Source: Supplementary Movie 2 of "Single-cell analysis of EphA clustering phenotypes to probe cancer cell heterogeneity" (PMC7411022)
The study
The authors let suspended human cancer cells settle on a glass-supported lipid bilayer carrying fluorescent ephrinA1, the ligand of EphA receptors, and image how ligand-bound receptors are arranged under single cells. The ligand can diffuse laterally in the bilayer.

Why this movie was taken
It is one of two live recordings, each of a different ovarian cancer line, made to follow the receptor pattern over time; this one shows HeyA8 cells, which the paper calls mesenchymal-like. Three panels show the same field. Left: fluorescence of Alexa 568-ephrinA1 (bright = more ligand). Middle: reflection interference contrast microscopy (RICM), where dark regions mark cell membrane in intimate contact with the bilayer. Right: apparently transmitted-light (bright-field) view of the cell; the available description is cut off before this panel. 61 frames; no clock or scale bar is printed, and the frame interval is not stated.

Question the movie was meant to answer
How are the ephrinA1 signal and the cell-bilayer contact distributed under a HeyA8 cell, and do they change over time?

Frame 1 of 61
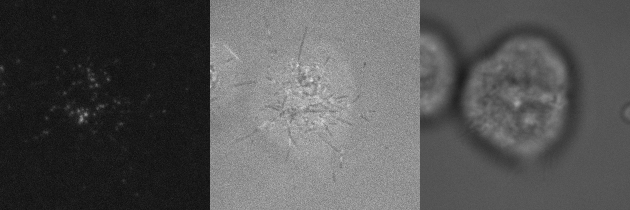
A HeyA8 ovarian cancer cell is meeting a substitute for a neighbouring cell: a fluid bilayer carrying labelled ephrinA1. EphA receptors on the cell's underside bind this ligand in trans. From other work, bound EphA receptors oligomerise and signal through their kinase domains, and the growing assemblies can be moved by actin or taken up by endocytosis. Because ephrinA1 diffuses laterally, receptors can gather it, so its fluorescence maps where ligand-bound receptor has concentrated. The movie asks whether that pattern, and the membrane contact beneath it, reorganises with time.

The cell has already engaged the ligand but has not spread. Its body is still rounded in transmitted light, and RICM shows no broad adhesion zone; instead, intimate contact is limited to thin, straight streaks under the cell, some radiating past its edge. These are probably filopodia or retraction fibres touching the bilayer. EphrinA1 is enriched in small, separate puncta, densest in a few groups beneath the cell's middle, with sparse ones farther out, rather than in one large central cluster. Many puncta lie in the region of the streaks, so receptors probably capture ligand at these narrow contacts first, although the still frame cannot show whether clusters form there or are carried there.

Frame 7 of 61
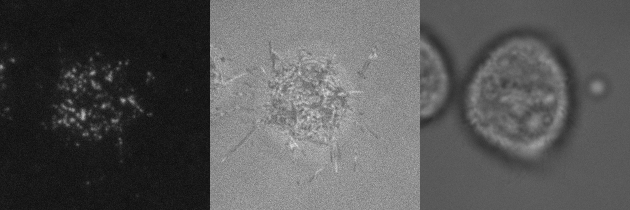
The HeyA8 cell is turning scattered finger-like touches into a close-contact zone, and its EphA receptors are capturing more ephrinA1 as that area grows. In RICM the separate streaks under the body progressively merge into a dense, mottled patch by about frame 5, still broken by small gaps where the membrane stands off. EphrinA1 puncta multiply and brighten across the same footprint. The brightest early group stays roughly where it was while new puncta appear around it, which favours local capture and growth of clusters over transport from one site; ligand diffusing in from the surrounding bilayer probably supplies them.

Some puncta line up in rows along slender processes at the cell's margin, supporting the earlier idea that filopodia-like contacts capture ligand. Several outer processes shift, and some turn from dark to bright in RICM, probably lifting slightly off the bilayer. The clusters have not merged centrally, and the body remains rounded, so its underside is settling without obvious spreading.

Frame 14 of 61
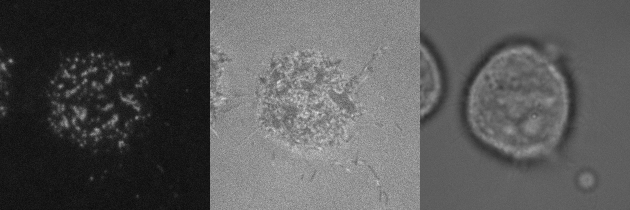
The HeyA8 cell is consolidating its hold on the bilayer: the close-contact zone pushes modestly outward and its edge becomes better defined, while many of the radial processes seen in RICM shorten, vanish or are absorbed into it. The contact spreads beneath a body whose transmitted-light outline barely widens, so the underside is probably flattening rather than the cell crawling outward.

From about frame 9, small continuous patches of intimate contact emerge within the mottled zone, clearest near one margin. Bright ephrinA1 clusters lie at or beside these patches, as expected if Eph–ephrin binding helps hold the membranes close, though tighter contact could equally let more receptors bind. Puncta now reach the periphery, and some interior ones become short bars or chains, probably by growth and local fusion. They show no collective movement toward the centre.

Process dynamics continue: one marginal process stays beaded with ephrinA1, while another long, bent one appears beyond the opposite part of that side by frames 12–14.

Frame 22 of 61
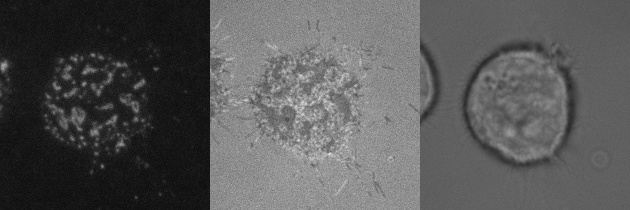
The HeyA8 cell is sorting its underside into tight-contact islands separated by membrane that stands farther off, and ligand-bound EphA is coarsening with them. EphrinA1 puncta enlarge and link into bars, branched patches and loops, and the largest assemblies keep growing. The number of separate clusters does not yet fall, because fine puncta remain near the rim and new ones form there. The largest patches coincide with dark RICM islands, strengthening the link between receptor clustering and close apposition. From about frame 17, one island carries ephrinA1 mainly around its border, with a dimmer interior. Ligand may be captured at the growing edge, crowded out of the middle or removed there; the movie cannot separate these. The clusters stay close to where they formed, so local growth and fusion still explain them better than inward transport.

The cell keeps probing: short contacts appear outside the footprint, some beaded with ephrinA1, including a row leaving one margin by frames 21–22. A marginal protrusion becomes more irregular, and the footprint extends a little toward the neighbouring cell, where thin processes lie between the two. The body remains round.

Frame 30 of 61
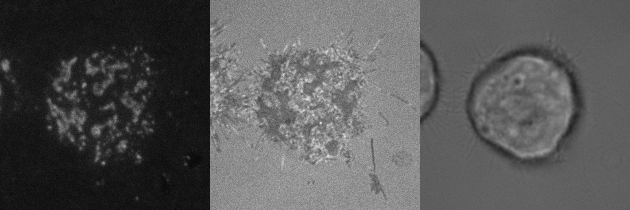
The HeyA8 cell is joining its tight-contact islands into broader territories, most clearly on the side facing its neighbour, where RICM shows a nearly continuous dark patch from about frame 25. EphrinA1 follows: by frame 30 that margin carries thick, often elongated bars, and a compact cluster near the opposite edge sits over a round contact island. Many interior clusters stay recognisable, so ligand-bound EphA probably still coarsens by local capture and fusion. Actin could be shaping the bars, but it is not labelled here. The neighbour's contacts also extend into the gap, while the body becomes slightly more angular without obvious spreading.

Beyond the margin, a small, round, once-floating body, probably a cell-derived vesicle, makes tight contact by frame 26 and concentrates ephrinA1, as if it carries EphA. At frame 29 it abruptly becomes a broader, fainter contact with two ephrinA1 spots beside a ligand-poor area, probably by collapsing onto the bilayer. Nearby, from about frame 27, a long outer process makes strong contact and ends in a tuft by frames 28–29. It gathers little ephrinA1, and signal under the tuft drops below the bilayer background, so close contact alone does not guarantee EphA enrichment.

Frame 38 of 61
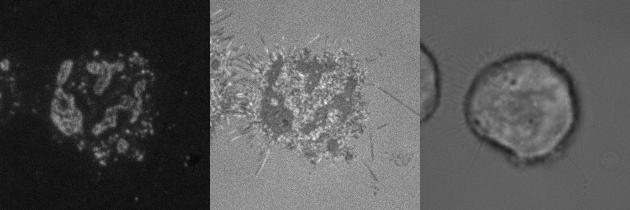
The HeyA8 cell's receptor-ligand assemblies are now coarsening into a few large, smooth-edged domains, and the tight contacts change shape with them. On the side facing the neighbour, separate ephrinA1 bars draw together by about frames 33–35 into one broad oval patch with an elongated one beside it. Across the underside, short segments link into a sinuous band by frames 37–38. Each large domain has a matching dark RICM territory, while the membrane between stands off and holds little ephrinA1. Short Eph–ephrin bonds probably pull the membrane close and exclude bulkier surface molecules, making fusion and smooth borders favourable; actin could also contribute. Several domains keep brighter rims, and fine puncta persist at the periphery.

Thin processes toward the neighbour multiply, and the first few ephrinA1 puncta appear among them in the gap. The body shows only a passing corner around frames 33–35. The outer tuft largely disengages by frame 37, and its ephrinA1 deficit fades at once, favouring reversible ligand displacement over a lasting bilayer defect there. The deficit beside the collapsed vesicle, which stays attached, persists.

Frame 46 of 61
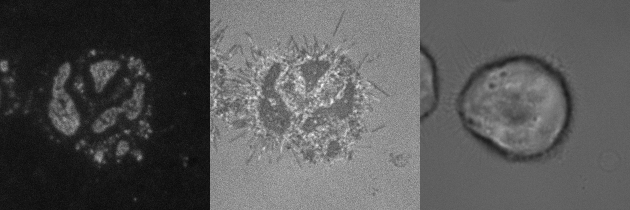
The HeyA8 cell's ligand-bound EphA domains are fusing and rounding off into a few compact plates. On the neighbour-facing side, the oval and elongated ephrinA1 patches are joined by about frame 41 into one curved domain, and the small stand-off gap inside it shrinks. The branched upper domain fills into a solid triangle by frames 43–45, while the sinuous band smooths. The three domains gain almost no area or ligand as they do this, and the triangle contracts by about a tenth while holding its ligand. Rearrangement of bound material that minimises the boundary therefore fits better than continued recruitment into them. RICM shows matching smooth contact territories.

The large domains remain apart and do not converge on the centre, so coarsening is still local. Brighter RICM signal between them suggests that the intervening membrane stands farther off, which would hinder further fusion.

From about frame 43, many short radial processes, probably filopodia, touch down around the margin. Most gather little ephrinA1, but puncta keep brightening among the contacts bridging toward the neighbour. The body tapers that way and loses its lower corner without clear spreading. The ligand deficit beside the collapsed vesicle begins to refill.

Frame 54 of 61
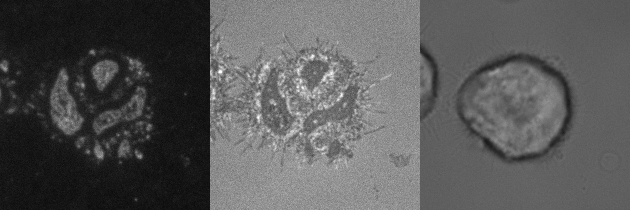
The HeyA8 cell's large EphA–ephrinA1 domains hold or slightly lose area while relaxing their outlines. The neighbour-facing domain fills its outer notch by about frame 50 and becomes a tapered teardrop whose tip then starts to draw back. The upper triangle rounds its corners gradually and shrinks a little at nearly constant ligand, reaching a blunt teardrop, still pointed on one side, by frame 54. The lower band becomes more even along its length. Such rounding suggests assemblies that can still rearrange, with tension along their borders; actin pulling could also reshape them.

RICM contacts change shape in step, and brighter, more continuous margins line several of them, so the membrane probably bends more sharply away from the bilayer there. That would help keep the domains apart, and none of the three merge. Small stand-off spots inside the neighbour-facing contact persist, so it is not completely sealed.

New ephrinA1 capture is clearest between the cells: from about frame 50 beaded chains of puncta run from the cell's pointed side to its neighbour, over processes seen in RICM, so contacts of one or both cells are binding ligand there. Elsewhere radial processes turn over with little ephrinA1, and the body does not spread.

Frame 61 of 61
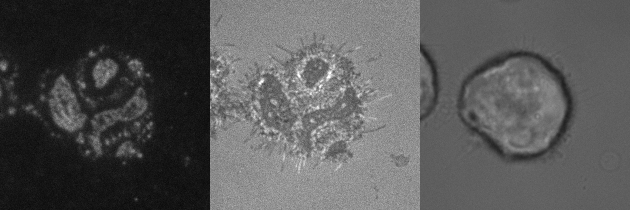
The HeyA8 cell's EphA–ephrinA1 domains are still remodelling at the end. The lower band extends an arm that links with a formerly separate cluster: RICM and ephrinA1 join across the gap at about frames 56–57, and by frame 59 the bridge is about as bright as the band, consistent with continued local fusion. That enlarged domain and the neighbour-facing one come very close; the ligand-poor gap between them narrows and partly fills by frame 61 without clearly closing. The tip of the neighbour-facing domain keeps drawing back as it has since about frame 50, and the end broadens over frames 59–61 until its RICM contact is blunt, as if border tension or a local actin pull shortened it. A few stand-off spots inside it persist. The upper domain stays a compact island ringed by raised membrane.

The ephrinA1 beads bridging to the neighbour brighten to about frame 58 and then hold, so these contacts keep their ligand while other filopodia-like processes turn over with little. The body keeps its taper without spreading. Across the movie, ligand-bound EphA has gone from scattered puncta to a few large domains matching tight contact, without gathering at one centre. Receptor signalling and endocytosis are not reported here.

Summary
EphA receptors under a HeyA8 cell bind laterally mobile ephrinA1, so ligand gathers where receptors hold it, and the bonds probably help keep the membranes close. At frame 1 the cell touches the bilayer through thin streaks and carries scattered ephrinA1 puncta. By frames 7–14 these touches have become a mottled contact zone with more puncta, some forming short bars; ligand under the cell rises about five-fold by frame 7. Over frames 17–30 tight-contact islands emerge and join while ephrinA1 coarsens into bars, patches and loops. By frames 33–46 local fusion and filling have produced a few large domains, each matching a dark RICM territory. From about frame 38 these three mostly reshape at nearly constant ligand: the upper triangle rounds into a blunt teardrop, the neighbour-facing tip draws back from about frame 50, and the lower band fuses with a nearby cluster by frames 57–59. Meanwhile beaded ephrinA1 contacts build up between the cell and its neighbour. The body tapers that way without clear spreading. Border tension could explain the rounding; the authors' movie legend instead attributes cluster dynamics to active transport of EphA by the cytoskeleton, which is unlabelled here.

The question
Both distributions change strongly. EphrinA1 begins as scattered puncta over narrow contacts (frame 1), becomes many clusters across a broad, patchy footprint (frame 14), then bars and patches (frame 30), and finally a few large domains with small clusters around the periphery (frames 46 and 61). Large ephrinA1 domains coincide with intimate contact, while the membrane between stands off. The match is incomplete: many late fine processes make contact with little ephrinA1. The clusters never gather at one centre; ligand spreads outward early, and later inward shifts are very small. In the companion PEO1 recording, ligand stays in small, separate clusters and matches RICM contact much less closely, so large plates are not an automatic result of mobile ligand. The movie answers the question clearly for the main cell, but only partly for cause and rate: ligand gain and contact darkening rise together to within about a frame, so their order is unresolved, and no frame interval is given.

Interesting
1. The domains behave somewhat like fluid assemblies: they fuse, fill notches and round off (frames 33–61), with little change in their bound ligand except by fusion. This could reflect border tension, but in other work EphA2 clusters promote actin polymerisation [PMC8397371], so actin may shape them too. Photobleaching the ligand and labelled receptor would test exchange, and acute actin or myosin inhibition would test whether rounding needs the cytoskeleton.

2. Large domains stay separate although they lie close together, and bright RICM margins ring some, especially the upper one at frame 61. Raised membrane holding bulky surface molecules might block fusion. The separation is clear, though one gap is narrowing at the end; the barrier is a guess. Multi-wavelength RICM could measure height, and labelling or trimming the glycocalyx could test exclusion.

3. Contact and ephrinA1 enrichment can part ways. The outer tuft (frames 28–36) had a ligand deficit that vanished as it disengaged. A small body, probably a vesicle, gathered ephrinA1 at frames 26–28, then flattened at frame 29 into a patch with a deficit that refilled by about frame 49. Late processes facing the neighbour are beaded with ephrinA1 while most others are not. These contacts may differ in available EphA or may displace ligand. The reversals are clear, the causes are not. Imaging tagged EphA together with a bilayer lipid dye would separate receptor absence, ligand exclusion and bilayer damage.

